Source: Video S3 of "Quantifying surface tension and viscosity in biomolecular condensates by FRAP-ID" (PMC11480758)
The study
The authors use combined atomic force and fluorescence microscopy to measure surface tension and viscosity of condensates made in vitro from the purified, GFP-tagged prion-like domain of the protein ELF3. They compare the results with other methods.

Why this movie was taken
It belongs to the passive microrheology experiments, in which fluorescent beads embedded in a condensate droplet are tracked to estimate its viscosity. There are no cells. Video S2 is captioned as using 50-nm beads; 180-nm beads were also used in the study. The bright spots are presumably beads; the droplet edge is not labelled. Epifluorescence, single greyscale panel. The printed clock runs from 0 to 407 s; scale bar 3 µm. The frame interval is not stated, and many frames in the file are repeats.

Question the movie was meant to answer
How, if at all, do the beads move within the condensate, and does their behaviour change over the recording?

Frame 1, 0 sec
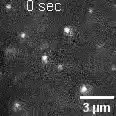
The system is a protein liquid built from the purified prion-like domain of ELF3, a plant clock protein. In other work this domain separates into liquid condensates on warming and later ages into a hydrogel (PMC13431640). Many weak, short-lived contacts between the disordered chains probably hold the dense phase together, and how fast they break and re-form sets its viscosity. Thermal collisions from surrounding protein and water jostle the embedded beads. In a simple liquid, each bead's mean squared displacement should grow in proportion to time, more slowly in a thicker fluid. If the chains instead form a lasting network, beads larger than its mesh would stay caged.

At the start, about nine distinct beads sit dispersed, mostly a micrometre or more apart, so they can serve as largely separate local probes. Their spots, 0.3 to 0.5 µm wide, reflect optical blur rather than bead size, and the fainter, diffuse ones probably lie above or below focus. One bright spot between the field's centre and its left side has a dimmer extension, possibly a second bead. No boundary is visible because the field lies inside one droplet about 30 µm across, whose edge appears only in the companion wide view; those beads are captioned as 50 nm. A single frame cannot show whether the beads are mobile or trapped.

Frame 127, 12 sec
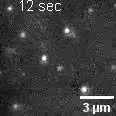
The condensate is holding its beads almost in place. Over 12 s most bright beads shift by less than 0.1 µm, little more than the uncertainty in locating them. In water, a 50- or 180-nm bead would typically wander roughly 10 to 20 µm in this time, so the dense ELF3 phase resists motion far more strongly, probably because the beads must wait for contacts between many chains to rearrange.

The beads are not all fixed, however. The bead at the upper left creeps about 0.15 µm, mostly after the first few seconds, while the one at the lower left and the one right of centre each shift about 0.1 µm. All three move mainly downward, but the brightest beads between them barely move and the right-edge bead goes up, which argues against drift of the stage or whole droplet. A dim companion of the upper central bead moves slightly away, so it is probably a separate, out-of-focus bead. This fits slow, independent diffusion in a viscous liquid, but 12 s is too short to exclude caging or local differences in the medium.

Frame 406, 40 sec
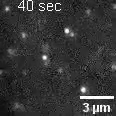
The condensate is letting its beads wander slowly in three dimensions. Over these 28 s the beads at the upper left and upper right each move about 0.2 µm, while the bright upper central bead ends almost where it was. Such unequal displacements are expected by chance in a uniform viscous liquid, so they do not require stiff and soft regions.

Beads also move in depth. The upper central bead's dim companion sharpens into a distinct spot by about 21 s and stays beside it, while the lower-left bead blurs and the one right of centre dims. These opposite changes, with the brightest beads still sharp, argue against focus drift. The central bead's extension also separates, supporting a second bead there.

If this is simple diffusion, nine trackable beads, including those that hardly moved, imply a viscosity of very roughly 15 to 60 Pa·s, the higher value applying if they are 50 nm across. Weak caging remains possible until longer tracks show whether beads keep spreading.

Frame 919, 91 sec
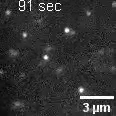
The condensate is still yielding slowly around its beads. The upper-left bead travels about 0.35 µm in 51 s, farther than one bead diameter even for 180-nm beads, which weakens the case for tight, lasting cages. The lower-right bead moves almost 0.2 µm, mostly in the first 20 s, then hovers. These different directions and timings still fit independent thermal motion rather than flow or drift.

Motion in depth continues: the left and upper-right beads sharpen, while the upper central bead's companion blurs. The dim spot below the central bead fades, probably as that bead leaves focus.

The clearest beads have a mean squared displacement of about 0.03 µm². Assuming simple diffusion, that gives roughly 15 to 50 Pa·s depending on bead size, consistent with the earlier estimate and with no obvious stiffening. The bright upper central bead again barely moves; chance, larger size or local trapping could explain it.

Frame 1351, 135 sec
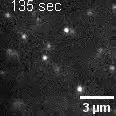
The condensate is still flowing around its beads at much the same slow pace, with no clear stiffening. The upper-left bead moves another 0.24 µm, about half of it in the first 14 s, while the left and lower-right beads each creep roughly 0.16 µm. The five clearest beads give a mean squared displacement near 0.023 µm² over 44 s, or roughly 20 to 65 Pa·s depending on bead size if they diffuse simply. These beads share a slight leftward component, but the upper-right bead moves rightward, as do the beads of the whole droplet on average in the wide view. The leftward shift is therefore probably chance rather than drift.

Exchange through depth continues in opposite senses. The bead above the central one sharpens as it moves 0.2 µm away, and the one at the right edge also sharpens, while the upper-right bead blurs, so a change of focus is an unlikely cause. The upper central bead has again moved little. Its repeated stillness makes local trapping or a larger size possible, but one bead among several could still be chance.

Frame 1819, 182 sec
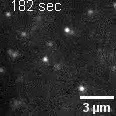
The condensate is still letting neighbouring beads move apart slowly, as expected when the ELF3 chain contacts keep rearranging. The largest moves come from two dimmer beads: the one right of centre and the one above the central bead each climb about 0.25 µm. The central bead goes down about 0.14 µm, while the left bead climbs more than 0.2 µm, mostly after 15 s, so the separation of that pair grows by roughly 0.3 µm. Shared drift cannot produce such opposite moves.

Motion in depth remains independent. One member of the blurred left pair sharpens and the right-edge bead brightens, then dims, while the small bead near the top fades over about 20 s and the left bead dims.

The five clearest beads have a mean squared displacement near 0.023 µm² over 47 s, giving roughly 20 to 70 Pa·s depending on bead size under simple diffusion. Given so few beads, this shows no clear stiffening. The upper central bead stays almost still again, leaving local trapping or larger size possible.

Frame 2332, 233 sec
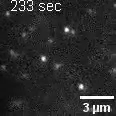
The condensate is still rearranging slowly around its beads, and their uneven steps look more like chance than a change in the material. The upper-left bead, earlier the most mobile, moves less than 0.1 µm, while the lower-right bead climbs almost 0.2 µm. The central bead hovers for about 40 s, then shifts about 0.1 µm in the last 9 s. The right-edge bead moves down about 0.2 µm as others climb, so shared drift cannot explain the pattern.

The same five clear beads give a mean squared displacement near 0.012 µm² over 51 s, or roughly 45 to 155 Pa·s. That apparent thickening is probably a sampling effect. Two dimmer beads go much farther, about 0.25 µm above the central one and at least 0.3 µm at the left edge, and beads across the whole droplet in the wide view keep their earlier pace.

Depth exchange also persists: the upper central bead's companion sharpens while the upper-right bead fades. The upper central bead again barely moves beside this companion, which shifts about 0.1 µm; any trapping is probably very local, or that bead is larger.

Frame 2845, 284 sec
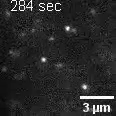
The condensate is still flowing around its beads at its usual pace. The lower-right bead travels about 0.3 µm, half of it in the first 16 s, and the bead above the central one climbs more than 0.2 µm for the third interval running, mostly after 250 s. The five clearest beads average about 0.024 µm² over 51 s, or roughly 20 to 70 Pa·s under simple diffusion. One bead dominates that average, so the low value of the last interval was probably sampling noise rather than stiffening.

The upper central bead, until now nearly still, climbs almost 0.2 µm by 275 s while the central bead moves slightly down. Shared drift cannot explain this, and it weakens permanent trapping of that bead, though a slowly yielding cage or larger size remains possible. Its companion makes a similar shift; their separation changed earlier, so a rigid link is unlikely.

The bead above the central one sharpens while those at the upper left, left and right edge fade, consistent with independent motion in depth, although bleaching may contribute to the dimming.

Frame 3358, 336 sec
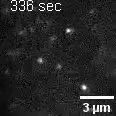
The condensate is still giving way around its beads, with no sign of stiffening. The central bead, which had mostly hovered, creeps about 0.26 µm leftward, mostly in the first 26 s, and the dim upper-left and left beads move about 0.3 and 0.25 µm up and to the left. The lower-right bead, the farthest traveller last time, now barely moves. This swapping of roles favours chance steps in a similar medium over fixed soft and stiff regions. The five beads followed from the start now average about 0.05 µm² over 52 s, or roughly 10 to 35 Pa·s, though two of them are blurred and less certain.

The upper central bead gradually descends about 0.2 µm, nearly undoing its recent climb, as its separation from its companion shrinks from about 0.55 to 0.33 µm. Other beads climb meanwhile, so this is not shared drift. The reversal could reflect a weak elastic pull from the chain network, but one return is equally expected by chance.

The central bead and the one above it blur while the lower-right bead stays sharp, which independent motion in depth explains better than bleaching alone. A dim pair toward the lower left flickers but stays visible.

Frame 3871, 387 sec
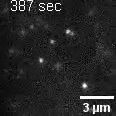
The condensate is still yielding slowly around its beads, so the chain contacts probably keep rearranging at much the same rate. The bead between the bright left-of-centre bead and the upper central one descends about 0.25 µm, gradually. The lower-right bead climbs about 0.16 µm, mostly in the first 25 s. Shared drift cannot produce these opposite moves. The left bead swings about 0.1 µm one way and then roughly 0.25 µm back, while the left-of-centre bead ends within 0.1 µm of its start.

The six clearest beads average about 0.02 µm² over 51 s, or roughly 20 to 80 Pa·s under simple diffusion. One bead contributes almost half of that, so modest ageing could go undetected in this field.

The descending bead and the left-of-centre bead sharpen, while the left-of-centre bead's dimmer right-hand neighbour blurs late. Motion in depth explains this better than bleaching or a focus change. The upper central bead moves about 0.1 µm as its companion sharpens below and to its right, so local trapping or a larger size remains possible for that one bead.

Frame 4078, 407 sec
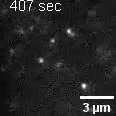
The condensate lets its beads move only slightly on this shorter, 20 s scale. The left-of-centre bead stays put, while the lower-right bead, the upper central bead and the one between it and the left-of-centre bead each shift less than 0.1 µm, close to locating error. A dim bead at the left moves farthest, slightly more than 0.1 µm, but its blur makes that uncertain. The five clearest beads average about 0.005 µm², below the roughly 0.01 µm² expected from earlier rates. Beads across the whole droplet in the wide view do reach about 0.01 µm², so the quiet here is a matter of few beads rather than stiffening.

The bead between dims, then sharpens again while its neighbours stay bright, probably a small excursion in depth.

Across the recording, beads wander slowly and unequally, with no strong change in pace. Followed from 7 to 100 s, the mean squared displacement of the lasting bright beads grows nearly in proportion to time, with no plateau. This fits a very viscous ELF3 liquid of several tens of Pa·s, if the beads are 50 nm, whose chain contacts probably keep re-forming. Lasting cages are unlikely; modest ageing is not excluded.

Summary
The dense phase is made of ELF3 prion-like chains, probably held together by many weak contacts. Embedded beads are pushed by thermal collisions and advance only as fast as the surrounding chains give way. In the first 12 s most bright beads moved less than 0.1 µm, far less than they would in water. By 91 s the upper-left bead had clearly moved, while the upper central bead had not. From 135 to 387 s beads took turns moving and hovering: the bead above the left-of-centre one climbed about 0.7 µm by 284 s, then fell back about 0.25 µm; the lower-right bead moved most by 284 s among the bright beads, the left-of-centre bead by 336 s. Beads also blurred and sharpened independently, as expected for motion in depth. Over 407 s, the upper central bead ended about 0.2 µm from its start, the lower-right about 0.3 µm, the left-of-centre about 0.4 µm, and the initially blurred bead above it about 0.8 to 0.9 µm. The condensate therefore behaved as a very viscous fluid, with no strong stiffening.

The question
The beads wander slowly, unequally and in different directions. The field is a zoom of a droplet about 30 µm across, seen whole in the companion video, and the many beads there answer the question better than the few here. In 37 beads followed throughout, mean squared displacement grows almost exactly in proportion to time from about 12 to 200 s, with no plateau. That supports simple diffusion and argues against lasting cages. It implies about 55 Pa·s for the captioned 50-nm beads, or 15 Pa·s if they were 180 nm. The slow intervals in this field, to 233 s and in the final 20 s, do not appear droplet-wide. The same 37 beads spread about a fifth more in the first third than later, with overlapping uncertainty, so slight early slowing remains possible but progressive hardening is not seen. Beads across the droplet share a drift of only about 0.2 µm over the recording.

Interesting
1. The upper central bead moved least and was among the slowest of the 37, while the bead above the left-of-centre one crossed more than 0.8 µm. The overall spread in mobility is about what chance gives beads of one size in one uniform fluid, and one bead as slow as this is expected among 37. Confidence in local stiffness or a larger bead is low. Many longer tracks with beads of one verified size would test it.

2. The upper central bead and its companion stayed roughly 0.3 to 0.6 µm apart throughout, although their separation varied. They might share a stiff patch or a loose protein link, but slow diffusion alone could keep them close, and nearby beads also drag each other through the fluid. Confidence in a physical link is low. Comparing correlated motion across many pairs, with and without a non-stick bead coating, would test it.

3. The upper-left and lower-left beads became diffuse by 407 s, while others sharpened late. Across the droplet, the number of sharp beads fell modestly, mostly in the first 80 s, as the diffuse background also dimmed. Beads probably moved in depth, perhaps with some bleaching or settling. Confidence in depth motion is moderate, but in a net direction low. Three-dimensional tracking with fixed-bead bleaching controls would separate these causes.

